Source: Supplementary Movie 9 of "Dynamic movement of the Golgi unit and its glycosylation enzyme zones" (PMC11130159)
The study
The authors tag endogenous glycosylation enzymes by CRISPR/Cas9 knockin in human cultured cells and use super-resolution microscopy to study where these enzymes sit in the Golgi and how they behave.

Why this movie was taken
It is part of the live imaging of enzymes at endogenous level. A Caco2 cell carries a Halo tag on GALNT6, an early O-glycosylation enzyme (magenta, Halo ligand dye), and expresses transfected mNeonGreen-golgin84, used as a marker of the Golgi rim (green; the supplement's legend names the tag and marker differently, but the label in the frames and the figure legend agree on this). No drug treatment is mentioned. 3D SCLIM spinning-disk imaging, 3 s per volume; the printed clock runs from 0 to 3 min. Playback is labelled x15 (30x in the legend). One grid unit is 2.98 µm. The view is closer and tilted by the end; parts may be replayed. Rectangles and coloured arrowheads are added by the authors.

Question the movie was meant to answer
How is the GALNT6 signal arranged relative to golgin-84, and what, if anything, happens to each over time?

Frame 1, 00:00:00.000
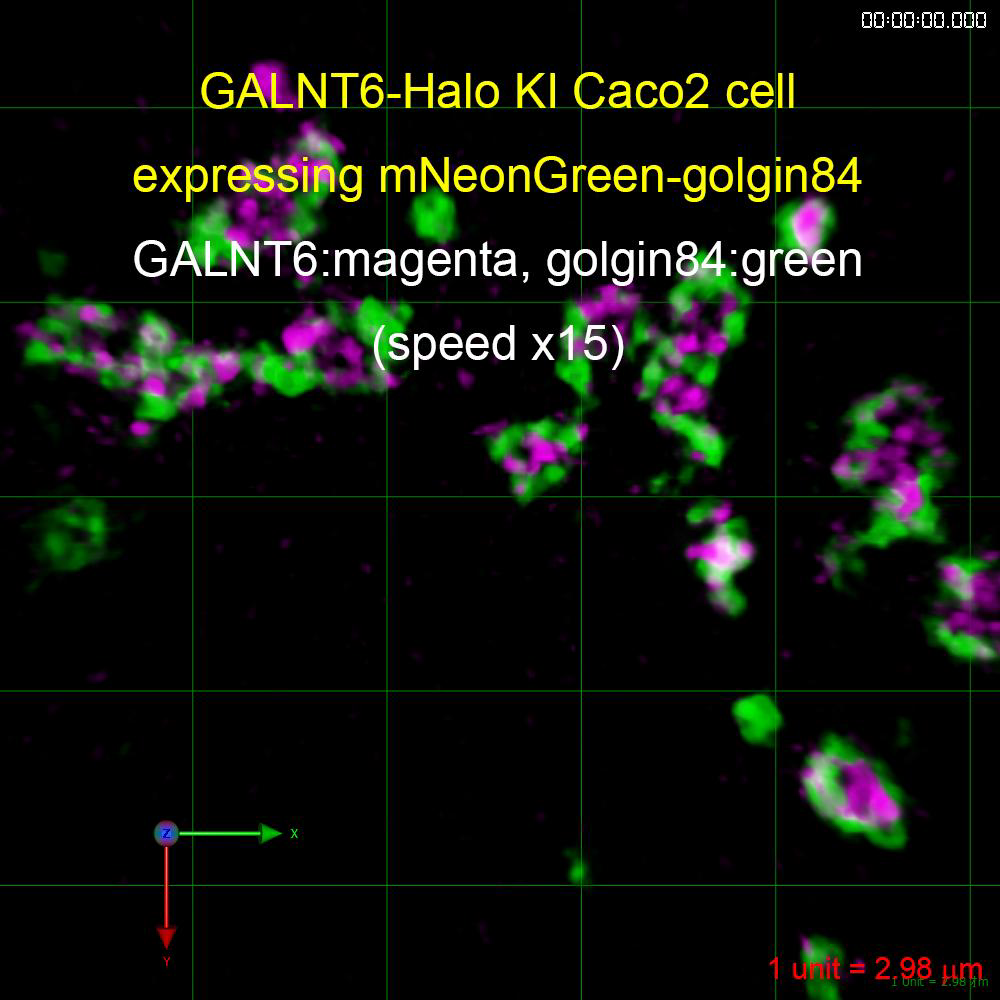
The Golgi of this Caco2 cell is where mucin-type O-glycosylation begins: GALNT6, a membrane-anchored enzyme with its catalytic domain in the lumen, adds the first GalNAc to serines and threonines of passing cargo. Golgin-84 is a coiled-coil tether anchored at cisternal rims, and other work implicates it in capturing COPI vesicles that move within the Golgi. Because GALNT6 is tagged at its own locus, its signal reports near-native levels, whereas golgin-84 is transfected and may be in excess. The movie asks whether the enzyme holds a fixed place relative to the rim or is rearranged within minutes.

At time zero the Golgi appears as separate or loosely linked units about 1–3 µm across. In several, golgin-84 forms an incomplete border around GALNT6, clearest in the oval unit at the lower right and the triangular one in the close-up. GALNT6 does not fill these interiors evenly; it sits in patches and knots, suggesting enzyme-rich zones within the cisternae. Overlap is limited, though some units mix more, possibly because they are viewed at another angle. A few golgin-84 bodies contain little GALNT6. Faint GALNT6 specks lie away from the Golgi, perhaps transport carriers or background; one frame cannot tell.

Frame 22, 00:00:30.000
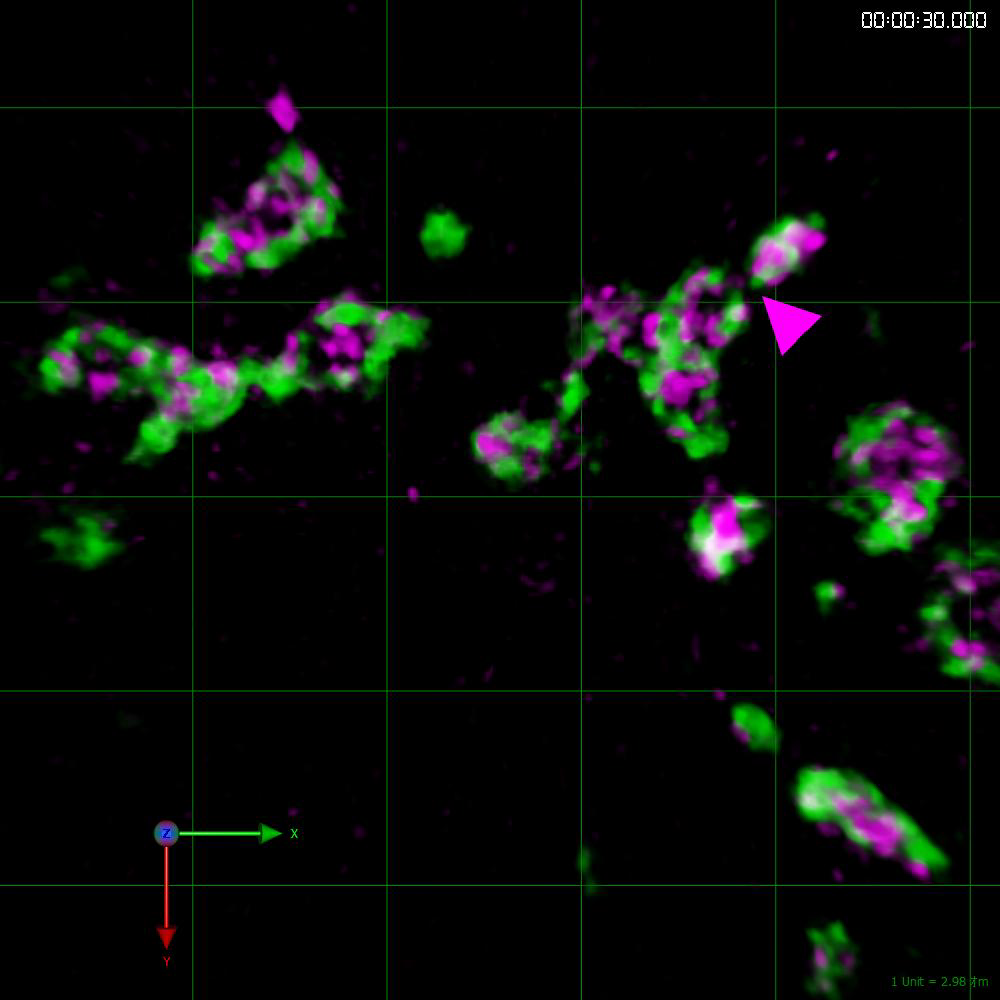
The Golgi units keep their identity over 30 s while their membranes and enzyme content are remodelled. Golgin-84 stays largely peripheral, but the GALNT6 patches inside it change pattern within seconds, so the enzyme-rich zones are probably mobile within connected cisternae rather than fixed scaffolds. Tilting of the units could account for some of this: the unit beside the central cluster passes from triangle to ring to a more mixed shape, and the oval one lengthens and narrows.

The clearest directed change is in the GALNT6-rich unit at the arrowhead. It first drifts away from the central cluster, then returns and elongates toward it, leaving only a narrow gap. This could precede contact and exchange of membrane, perhaps with microtubule motors pulling, but no fusion is visible yet.

The golgin-84 bodies poor in GALNT6 mostly stay so, and one GALNT6 body without obvious golgin-84 persists, which argues against rapid mixing between separate units.

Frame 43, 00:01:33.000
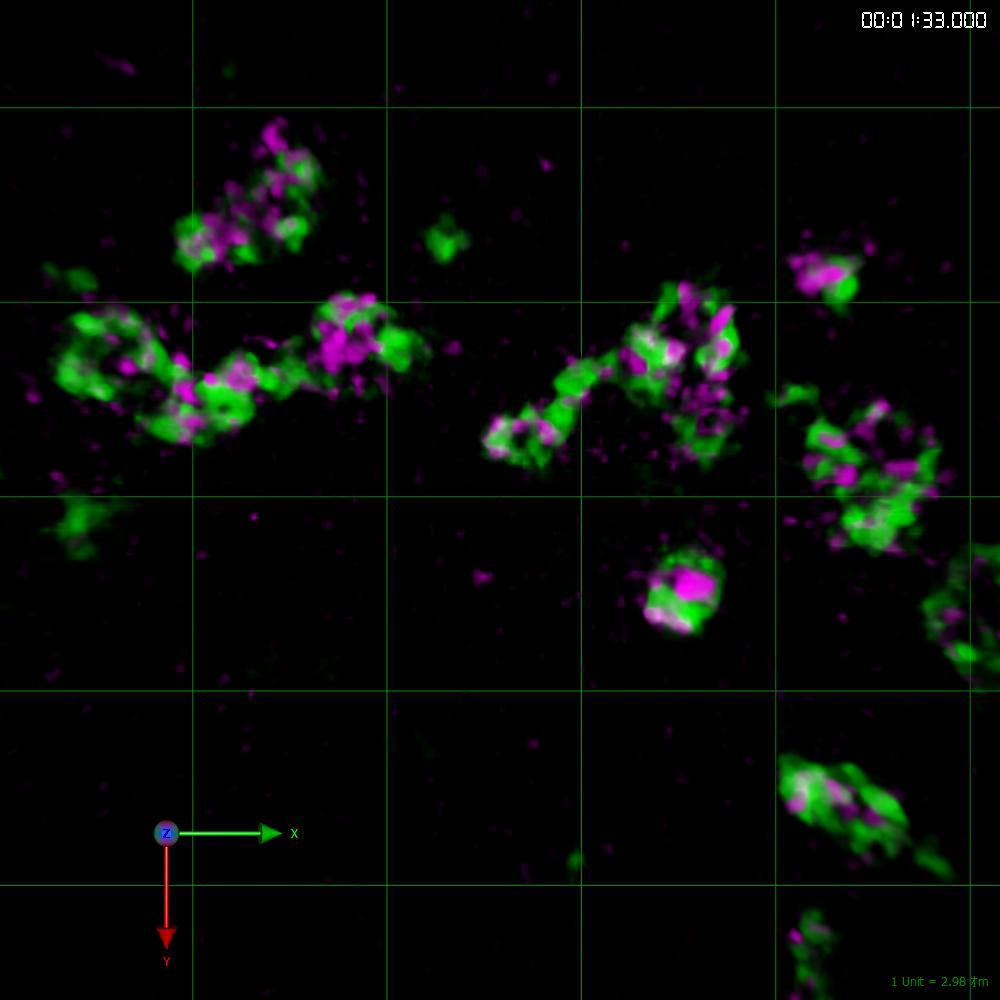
The Golgi units make and break contacts within about a minute. The GALNT6-rich unit first touches the central cluster at about 0:42. From 0:51 to 1:09 it sits on it, first with a seemingly continuous golgin-84 border, then by a narrowing neck. It is apart at 1:12, reaches the cluster once more through a thin strand at 1:15 and is clearly away by 1:21. This fits transient fusion and fission, or only tight docking; overlap in depth could mimic either. Just after separation the unit is about as large as before, and its GALNT6 has fallen little more than in the whole field, where signal declines by about a quarter over this time, probably through bleaching. Its further loss by 1:33 comes when it is already separate, so enzyme transfer to the cluster is not supported. The bright unit below keeps its signal, so units do not all fade alike.

Elsewhere, the beaded link between the cluster and its neighbour loses its GALNT6-rich part and becomes a more continuous golgin-84-rich tubule, probably a membrane bridge. A golgin-84 body that had sat beside the oval unit leaves between 0:33 and 0:36, moving about 1.2 µm in 3 s, a motor-like speed. At 0:39 golgin-84 nearly bridges the unit below to the cluster, and from 0:42 a similar body rests near the large unit; this could be one body travelling, but the jumps are too large to be sure.

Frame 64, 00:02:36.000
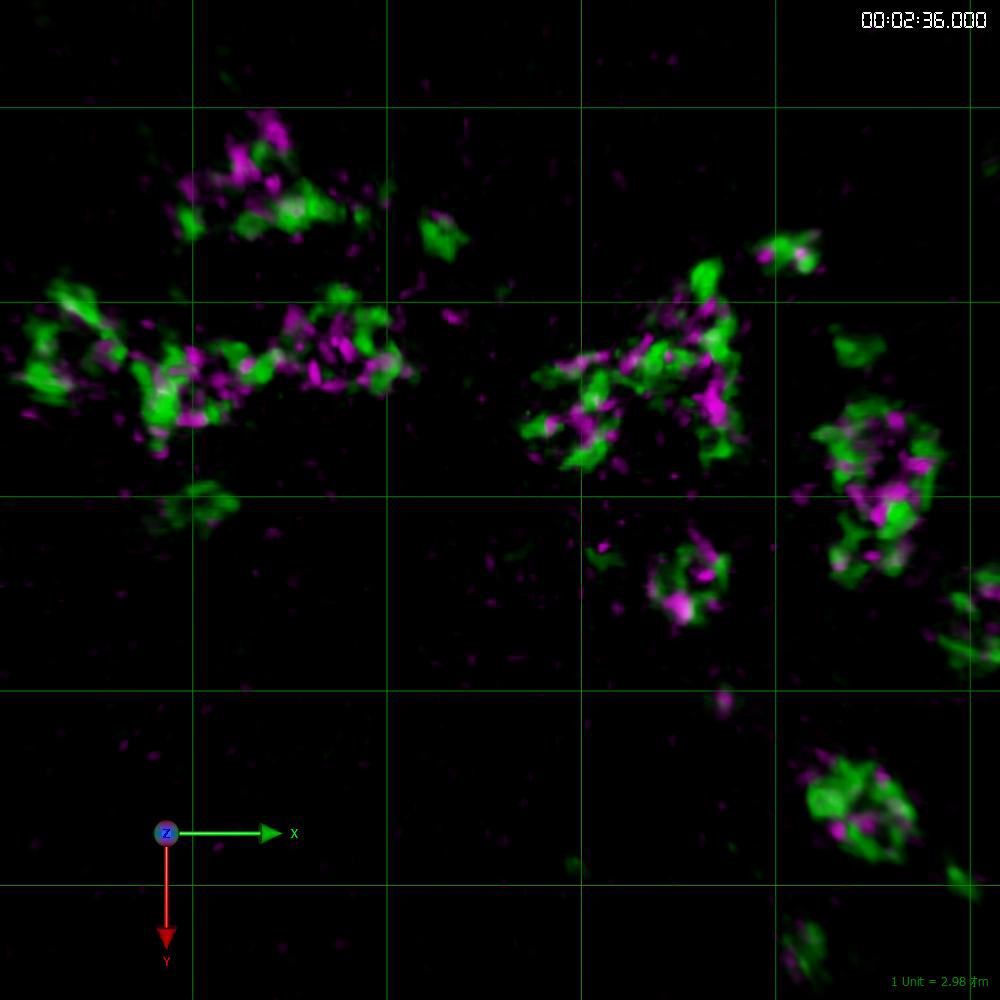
The bridged Golgi units draw closer, and enzyme-bearing membrane again lies between them. At 1:33 the link between the central cluster and its neighbour was mainly golgin-84. By 1:54–2:03 GALNT6 patches lie along it, and by 2:36 the link has shortened and broadened. This supports a real membrane bridge, with GALNT6 probably diffusing or carried through it, though single molecules cannot be followed and the approaching units may simply overlap.

The round unit below loses its compact GALNT6 core: it is in patches by about 2:03 and, after swings up and down, is a sparse golgin-84 ring with one bright GALNT6 spot by 2:36. Tilting or dispersal could explain this, but the whole field fades too: by 2:36 GALNT6 in the units is down to about half of its starting signal and golgin-84 to about 60%, so bleaching probably sets the trend and local change the swings.

The unit that docked earlier stretches at 2:06 into a strand about 1.4 µm long that almost reaches a golgin-84 knob on the cluster's tip, then backs off; it nears the tip again at 2:36, mostly golgin-84, without clear fusion. The large unit beside the cluster nearly splits around 2:00–2:27, then looks joined at 2:36. Even so, GALNT6 and golgin-84 remain largely in adjacent domains, so remodelling does not blend them.

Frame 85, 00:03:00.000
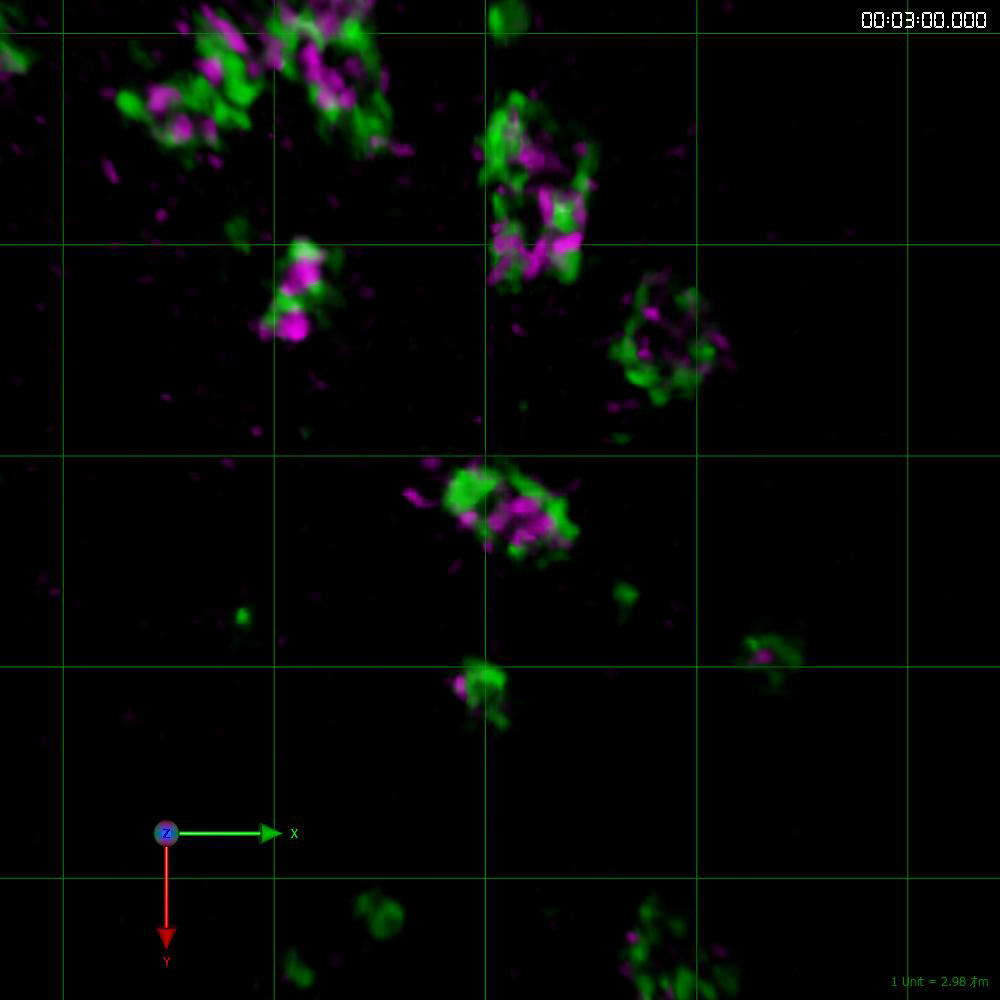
The Golgi units end the three minutes still changing shape and partners, with GALNT6 and golgin-84 still mostly in adjacent zones. The small round unit below the cluster partly reverses its earlier change: strong GALNT6 patches are back by 2:45, fade again by 2:54 and return by 2:57, and at 3:00 it holds two compact knots separated by golgin-84. Gains and losses this fast point to tilting or redistribution rather than export. They ride on a steady fading of both markers in all units, to about half of the starting signal by 3:00, most likely bleaching.

The unit that docked earlier does not dock again. It moves about 1.6 µm away from the cluster between 2:36 and 2:45, nearly all of it in the first 3 s, a speed of about 0.5 µm/s that is compatible with microtubule motors, and it is lost from view soon after 2:48. The cluster and its neighbour stay joined or closely apposed, as do the two halves of the large unit, whose GALNT6 ends mainly in one half.

The boxed oval unit lengthens and rounds again, yet finishes with GALNT6 patches largely inside a golgin-84 border. The final pan shows a single 3:00 time point, so its displacement is not Golgi movement.

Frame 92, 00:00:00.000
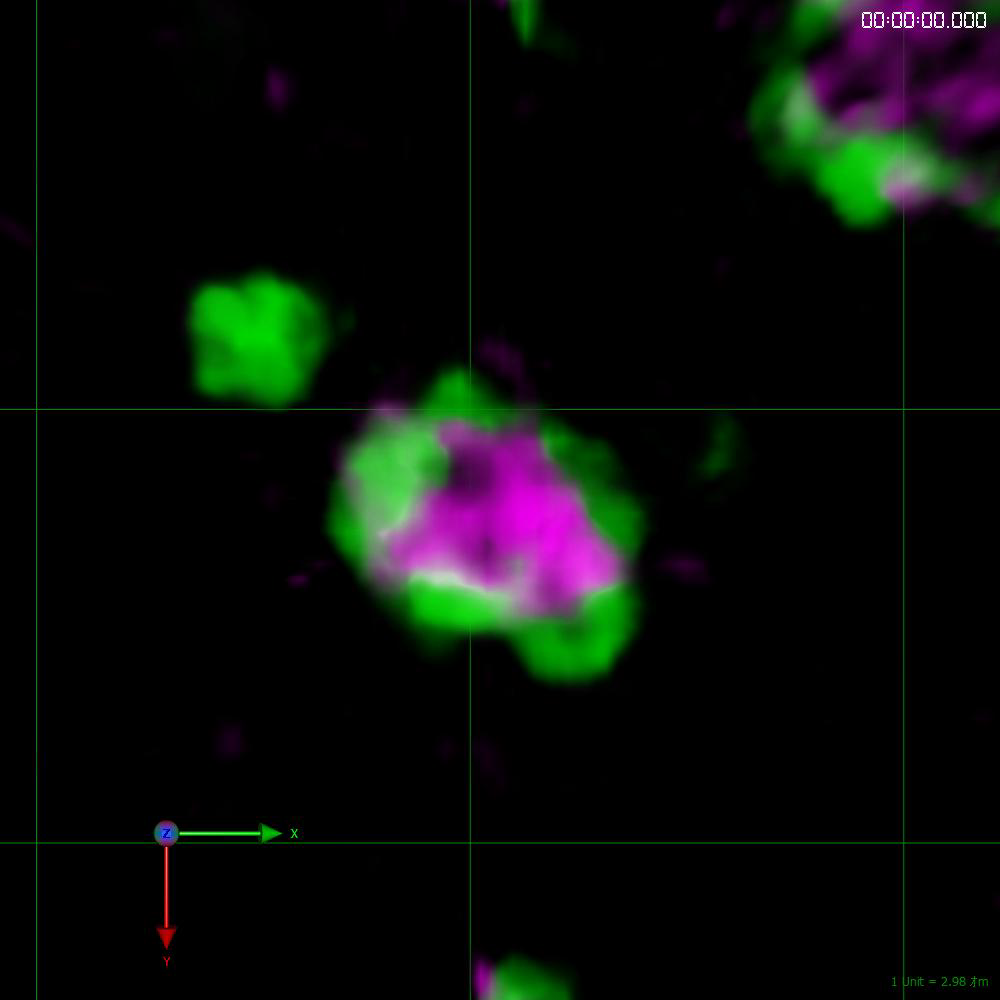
The clock has returned to zero, so this is the boxed oval Golgi unit three minutes earlier, not a recovery from its 3:00 state. At the start, the unit holds GALNT6 as a broad, nearly continuous core with one darker gap, and golgin-84 surrounds most of it in lobes. This fits an enzyme-rich cisternal interior seen roughly face-on, bounded by rims: golgin-84 is brightest within about 0.1–0.2 µm of the edge, GALNT6 deeper than that. The two overlap along parts of the border, where the domains may meet or lie above one another. My first note made GALNT6 too patchy for this unit.

By 3:00 the same unit, still about 2 µm long, has GALNT6 in separate patches and a more broken golgin-84 border. Its total GALNT6 is then about half, as in the other units, so bleaching probably explains the loss of signal and some of the grain, while redistribution within the cisternae probably adds to the patchiness.

A golgin-84 body without clear GALNT6 lies beside the unit at zero but is missing there at 3:00. The wide view showed it moving off between 0:33 and 0:36, so it did not merge with the unit.

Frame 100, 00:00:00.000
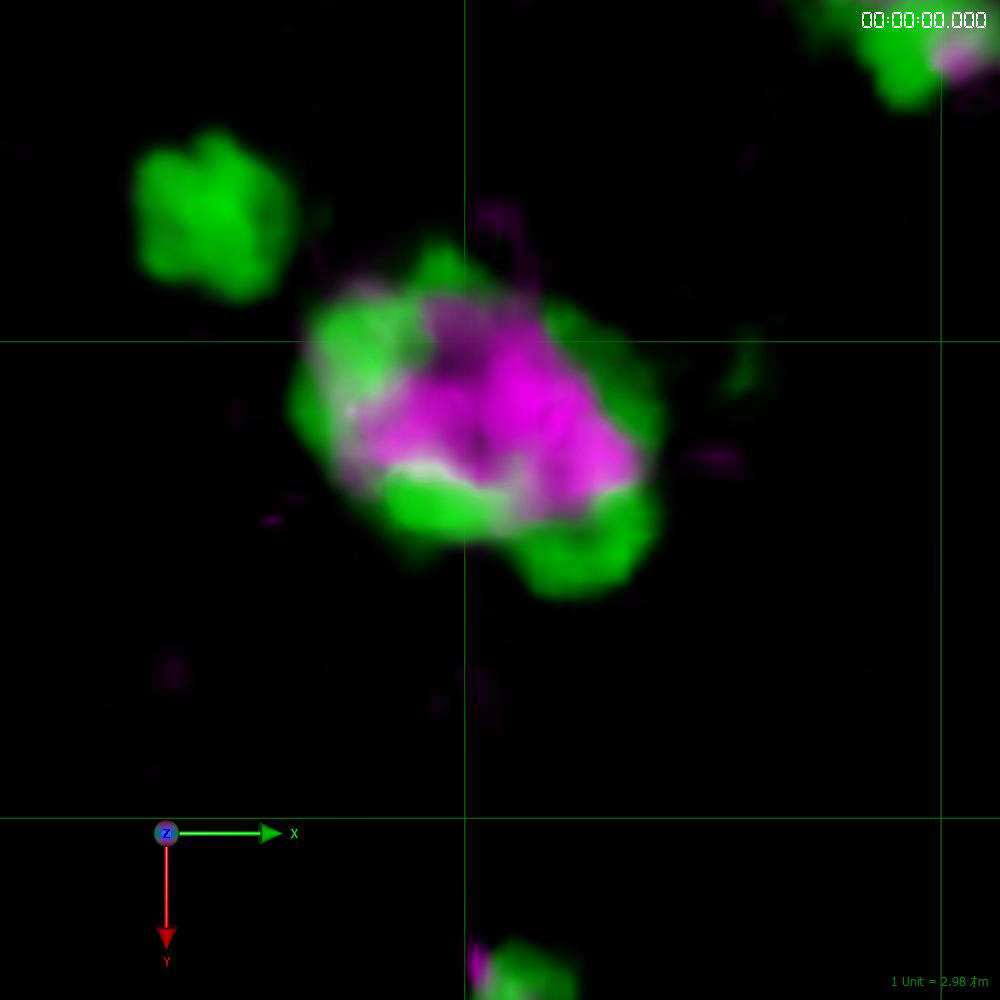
The Golgi unit itself does not change here: the clock stays at zero, and only the viewing angle begins to shift. That still helps, because it tests whether the arrangement of GALNT6 and golgin-84 depends on one line of sight. In this slight tilt, GALNT6 keeps its broad central core and golgin-84 its lobed, incomplete border, as expected if the enzyme fills cisternal interiors and golgin-84 occupies their rims. The tilt is too small to tell an edge ring from a shell that also covers the top or bottom.

The darker gap in the core now looks partly filled with GALNT6, so it is probably a shallow or slanted thin spot rather than an opening through the whole stack; this qualifies my last note. On one flank golgin-84 still overlaps GALNT6, so the two may lie above one another there. The neighbouring golgin-84 body, about 0.8 µm across, still shows no clear GALNT6.

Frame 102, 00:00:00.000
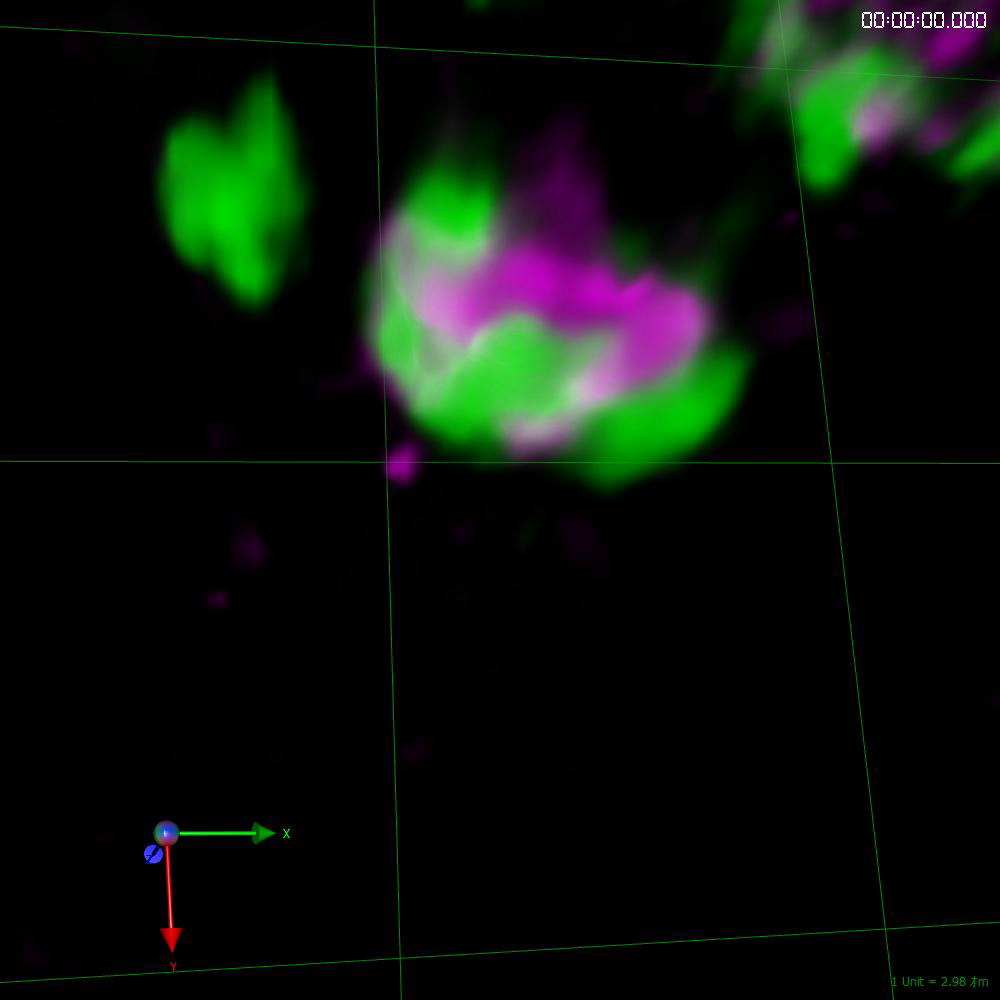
The Golgi unit is still at time zero, and the steeper view shows how its enzyme zone and rim fit together in depth. Golgin-84 forms a thick, lobed wall along the near flank, with one lobe now passing in front of the GALNT6 core, while GALNT6 remains exposed on the face between the lobes. This favours an incomplete side wall or cup over a flat ring or closed shell, as expected if golgin-84 marks the rims of several stacked or folded cisternae. GALNT6 also shows below the front lobe, so the border has gaps or the enzyme reaches the rim there. Poorer axial resolution probably stretches the unit and adds to the apparent overlap.

A GALNT6 spot near the limit of resolution, without clear golgin-84, appears just outside the unit. It was probably hidden behind the unit and could be a carrier or a tubule tip; its appearance is not budding. The neighbouring golgin-84 body still lacks clear GALNT6 from this angle, so hidden enzyme is less likely.

